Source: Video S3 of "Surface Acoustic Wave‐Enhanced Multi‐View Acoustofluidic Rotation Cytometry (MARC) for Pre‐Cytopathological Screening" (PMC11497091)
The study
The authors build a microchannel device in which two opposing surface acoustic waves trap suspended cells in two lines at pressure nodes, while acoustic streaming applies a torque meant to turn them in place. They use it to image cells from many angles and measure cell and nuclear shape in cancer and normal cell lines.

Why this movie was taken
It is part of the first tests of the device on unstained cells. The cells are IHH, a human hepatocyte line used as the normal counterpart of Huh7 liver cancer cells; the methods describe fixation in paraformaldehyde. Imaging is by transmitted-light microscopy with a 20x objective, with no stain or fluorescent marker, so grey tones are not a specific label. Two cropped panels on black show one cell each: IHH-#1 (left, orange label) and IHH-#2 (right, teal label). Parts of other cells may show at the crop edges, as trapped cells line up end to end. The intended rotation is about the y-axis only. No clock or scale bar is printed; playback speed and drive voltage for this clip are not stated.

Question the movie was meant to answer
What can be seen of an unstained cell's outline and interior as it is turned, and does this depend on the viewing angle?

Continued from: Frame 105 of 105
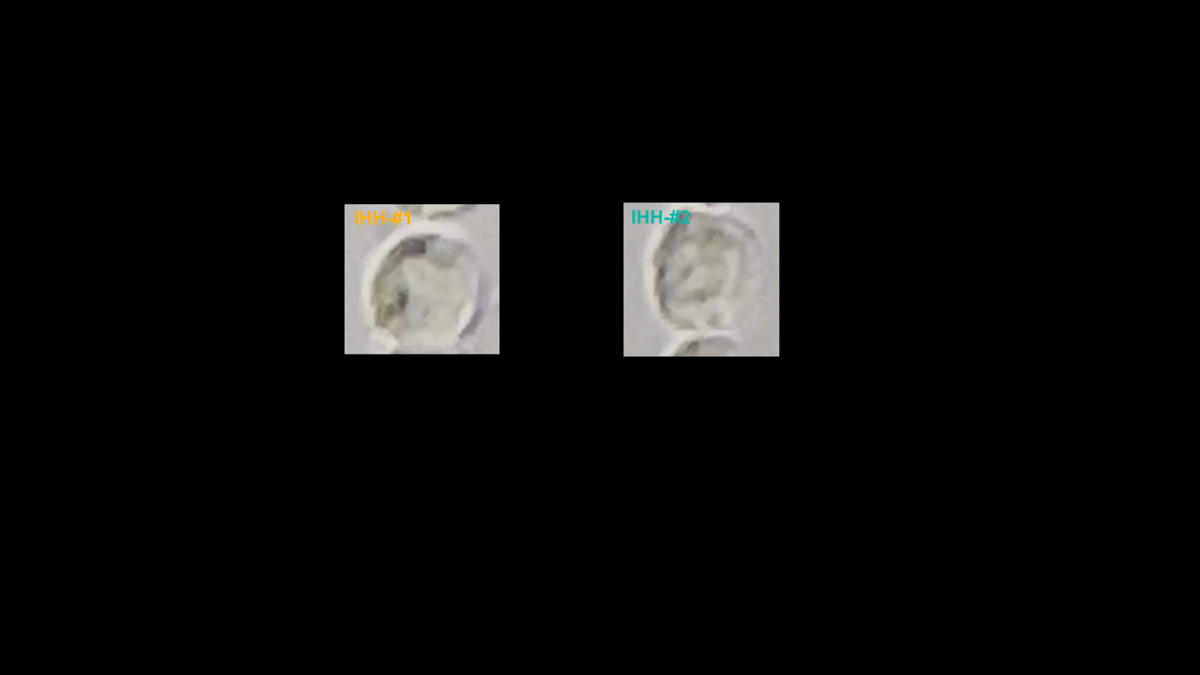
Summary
Sound holds these two fixed, rounded hepatocytes in line, while streaming should turn each about its long trapped axis. In other cells, paraformaldehyde stiffens the surface several-fold (PMC5359366), so changing outlines probably reflect new views rather than active reshaping. IHH-#1 returns to its first view at frame 71 and then repeats its views in the same order to the end: 84 resembles 15, 98 resembles 29, and 105 resembles 36. It therefore turns one way, about once every 69-70 frames, and completes roughly one and a half turns. IHH-#2 turns more slowly: frames 100-105 repeat frames 12-15, about 89 frames later. In IHH-#1 a spot and a groove approach each other from opposite flanks by frame 8, and a flank patch crosses the face the other way between frames 30 and 57, because both faces of a see-through cell are visible at once. IHH-#2 goes from oval to lopsided (20), shows a tongue (30) and bulges along one flank (57). Its small side body moves from one flank to the other (3-30) and back (50-79).

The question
The movie answers this partly. Without stain, the outline, surface relief, coarse shading and a smooth internal area can be seen, and they depend on the viewing angle: they change as the cell turns and come back when the same side returns. One view would therefore misrepresent either cell's shape. The interior is less clear. The clip was made to show a nuclear outline, and IHH-#1 gives the best candidate near frames 24-36, returning at 93-105. That return argues against chance refocusing, but the boundary never closes. The same flank also stays darker through a whole turn in both cells, and in Huh7 cells of the companion movies, so uneven lighting makes part of the crescent. Views half a turn apart are not mirror images either, so focus and lighting also shape each view. Without a clock the turning speed is unknown, and the side body's repeated drift along the line suggests a slight tilt from pure y-axis rotation.

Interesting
First, IHH-#1 keeps dark material near its upper pole through many views (frames 1, 30, 57, 84, 105), as expected of something near the rotation axis. It could be clustered organelles, a fold, or a remnant of hepatocyte apical polarity or contact with a neighbour, with lighting adding to it. I am fairly sure it persists, but unsure what it is. Actin, MRP2 and mitochondrial stains imaged in three dimensions would test this.

Second, both cells seem to have lobes and furrows, clearest in IHH-#2 at frame 57. Other cells store excess surface in folds and bleb-like protrusions when they round up (PMC4807848); fixation shrinkage could also contribute. I am moderately confident in surface relief; vacuoles remain possible. Membrane-dye confocal imaging of the same cells before and after fixation would help.

Third, the small body or tongue beside IHH-#2 circles with the cell: one flank near frames 3-10, the opposite flank near 28-50, and the first flank again near 77-97. I am fairly confident that it is one structure held on the surface, and unsure whether it is a bleb, a flap or stuck debris. Membrane and annexin V labelling before fixation, then tracking at known angles, could distinguish these.

